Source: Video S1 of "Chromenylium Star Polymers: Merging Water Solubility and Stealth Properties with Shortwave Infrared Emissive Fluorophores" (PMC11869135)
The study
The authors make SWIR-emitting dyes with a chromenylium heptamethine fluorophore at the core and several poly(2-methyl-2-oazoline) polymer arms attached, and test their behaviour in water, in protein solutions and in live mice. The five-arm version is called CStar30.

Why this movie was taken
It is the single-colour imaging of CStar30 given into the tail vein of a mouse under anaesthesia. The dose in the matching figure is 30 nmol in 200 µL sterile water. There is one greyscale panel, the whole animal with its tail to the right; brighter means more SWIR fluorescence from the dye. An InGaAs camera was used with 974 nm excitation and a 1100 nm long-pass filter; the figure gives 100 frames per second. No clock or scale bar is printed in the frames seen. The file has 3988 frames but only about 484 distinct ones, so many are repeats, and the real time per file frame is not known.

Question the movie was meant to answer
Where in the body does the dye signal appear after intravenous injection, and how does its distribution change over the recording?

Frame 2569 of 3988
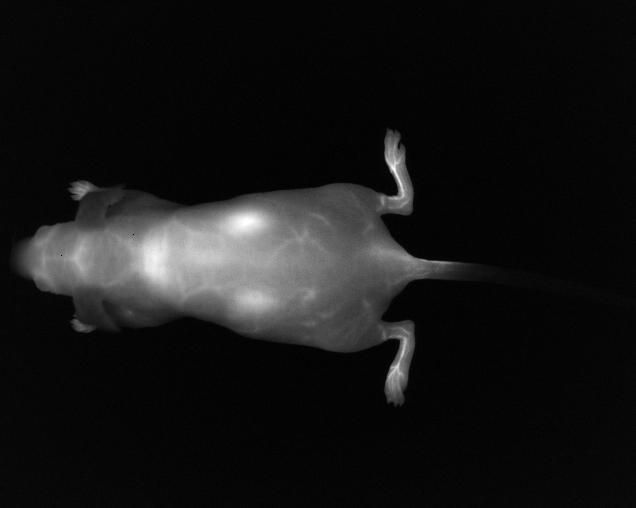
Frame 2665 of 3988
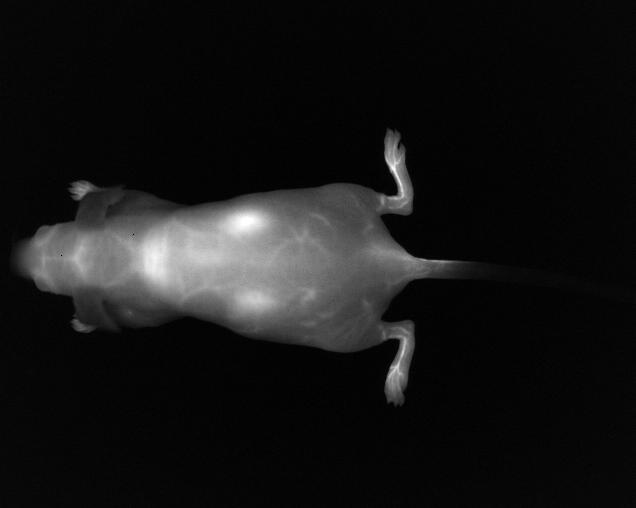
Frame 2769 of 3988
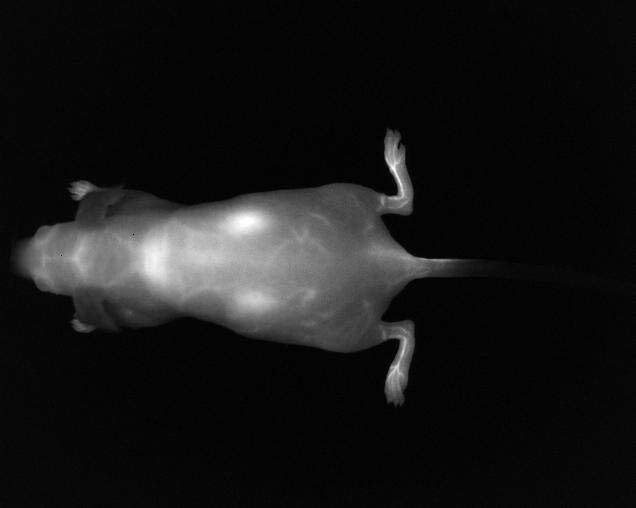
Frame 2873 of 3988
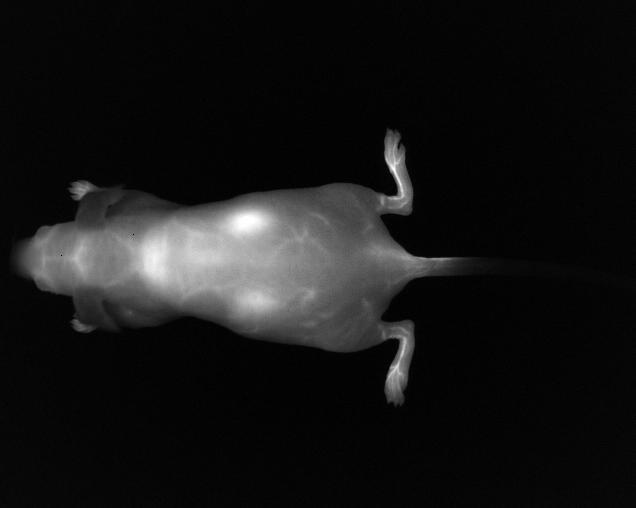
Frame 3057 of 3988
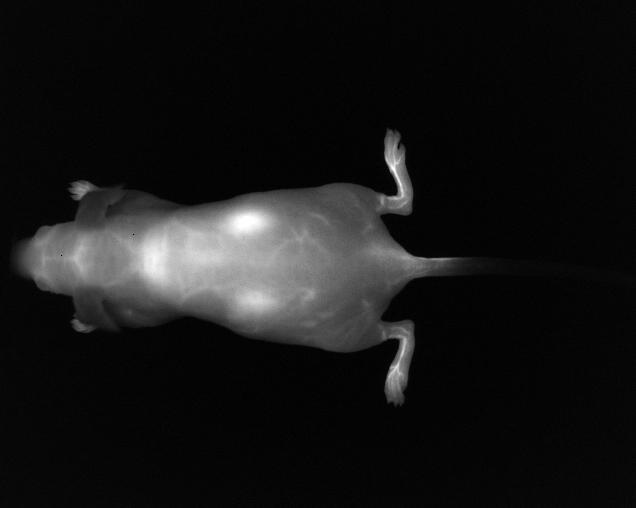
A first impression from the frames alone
Body-wide signal keeps rising although the visible tail supply has mostly gone. By the notes' measurements kidney and skin rise about 15% over this stretch, and head and paws somewhat less, while the tail base is far dimmer than at its peak. A mixed blood pool with little new input would be expected to level off or fall. Possible causes are hidden residual input, anaesthetic vasodilation enlarging superficial blood volume, slow leakage, the fluorophore becoming brighter as it disperses or meets serum protein, or laser or gain drift. The near-uniform rise favours a shared optical or fluorophore cause, while the smaller gain in head and paws suggests something regional too.

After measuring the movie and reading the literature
Tissue brightens while vessel contrast nearly levels off
In one mouse, after the dye injection has mostly cleared the tail, tissue beside the blood vessels keeps brightening by 7-16% while the vessels' own contrast rises far less in most places, which fits dye seeping into tissue better than a brighter lamp or dye, though seepage itself was not seen.

What is missing first: nothing here labels blood alone, there is one intravenous movie of one mouse, and capillaries are not resolved. Leakage is therefore inferred.

The late rise is real. Between frames 2500-2640 and the end, rump skin gained 12-15%, the lower kidney 15%, hind paws 11%, the head 8.5% and a head vessel 6%. 'Near-uniform' does not hold, because equally bright regions rise by different fractions. The visible tail lost less than 1% of what the body gained.

A brighter lamp, a brighter dye or more dye in the blood should raise the vessels' contrast with the tissue. I measured how far vessels stand out from the tissue beside them. Contrast rose less than tissue in 5 of 5 body regions: about 0% against 7.5-8% at head and shoulders, 1.5-3% against 13-16% at pelvis and rump. Separate frames for choosing and measuring agreed. Contrast had climbed several-fold earlier, then nearly stopped, while tissue kept climbing.

Some measurements go against a clean plateau. Of 12 reliable automatically found objects, 3 gained as much contrast as tissue or more; 9 gained less and 7 were within 3% of flat. In the hind limbs, after correcting a 0.2-pixel shift, all 6 sections gained less than the flank, but 2 still gained 8%. A small continuing blood rise, especially towards the rear, is therefore possible.

The likeliest reading is dye passing from a nearly level blood pool into tissue. Slow filling or anaesthetic widening of small skin vessels would look the same here and is the main rival. Later stills lean towards leakage: at 15 minutes vessels are indistinguishable yet body and paws glow (Fig S17A), and both two-colour mice glow in body and paws at 10 minutes (Figs S26, S27), though those images are scaled one by one. Serum does not brighten the dye (Fig 4C).

The paper follows kidney and bladder and reads vanishing vessels as flow into the renal system. If tissue filling contributes, the circulation-time estimate mixes two processes; this movie cannot settle that.

Leakage of a small, protein-shunning dye into skin is expected; a 3 kDa shielded renal dye peaks in rat skin at 5-10 minutes (PMC10276870). What is left as new is the dye and the early time. The decisive test is co-injecting a large blood-confined dye in a second colour: if its tissue signal stays flat while CStar30's rises, leakage wins. The deposited 14-bit files (S-BIAD1368) could settle the clock, 40 or 80 seconds.

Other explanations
1. Slow filling or isoflurane widening of unresolved skin capillaries: 20%. Same pattern over this span; isoflurane was used. Does not itself explain the later vessel-free glow. Not excluded.
2. Residual tail input: 8%. For: tail base still falls about 5% and rear contrast rises slightly. Against: visible tail loses under 1% of what the body gains, and head contrast is flat. The distal tail is partly out of frame.
3. Dye brightening on dilution or with protein: 4%. Should raise vessel contrast with tissue; mostly does not. Serum is slightly dimmer than water (Fig 4C). Dilution untested.
4. Laser, gain or exposure drift: 3%. Same failed prediction; tail base falls and rises vary by region. No reference tube, so small drift cannot be excluded; flat background would not reveal it.
5. Blur, motion, clipping, other: 5%. Outline sharpness changes by 3% or less; limbs do shift slightly.

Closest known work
Nearest: PMC10276870 (opened). ASP5354, a 3 kDa cyclodextrin-shielded near-infrared dye cleared by the kidney; rat normal skin peaks 5-10 min after i.v., ICG has fallen by 5 min, and vessel leakiness is the author's explanation. Left as new: this polymer dye, the first 40-80 s, and vessel contrast compared with adjacent tissue.
PMC11869135 (source, opened): kidney and bladder, no tissue leakage.
PMC9526902 (opened, 32): renal heptamethine; returned passages lack early vessel/tissue kinetics.
PMC6466385 (abstract only, 27): plasma-interstitial model of talaporfin fluorescence in dog heart.
PMC13463551 (abstract only, 23): star poly(2-oxazoline) followed by PET.

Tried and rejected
Uniform optical cause: rejected, rises vary by region. Wide tail window: contaminated by feet, redone. Upper kidney: clipped. Exponential fits (1100-13500 frames): poorly constrained. Breathing spectrum as a clock: ambiguous at 7-frame sampling. First wide-region contrast gave rump +5-6% and legs +7-10%, against a strict plateau; limb outlines and a 0.2-pixel limb shift explain part of the leg result, not all of it (two sections stay at +8%). My earlier wording that contrast is flat everywhere is withdrawn.

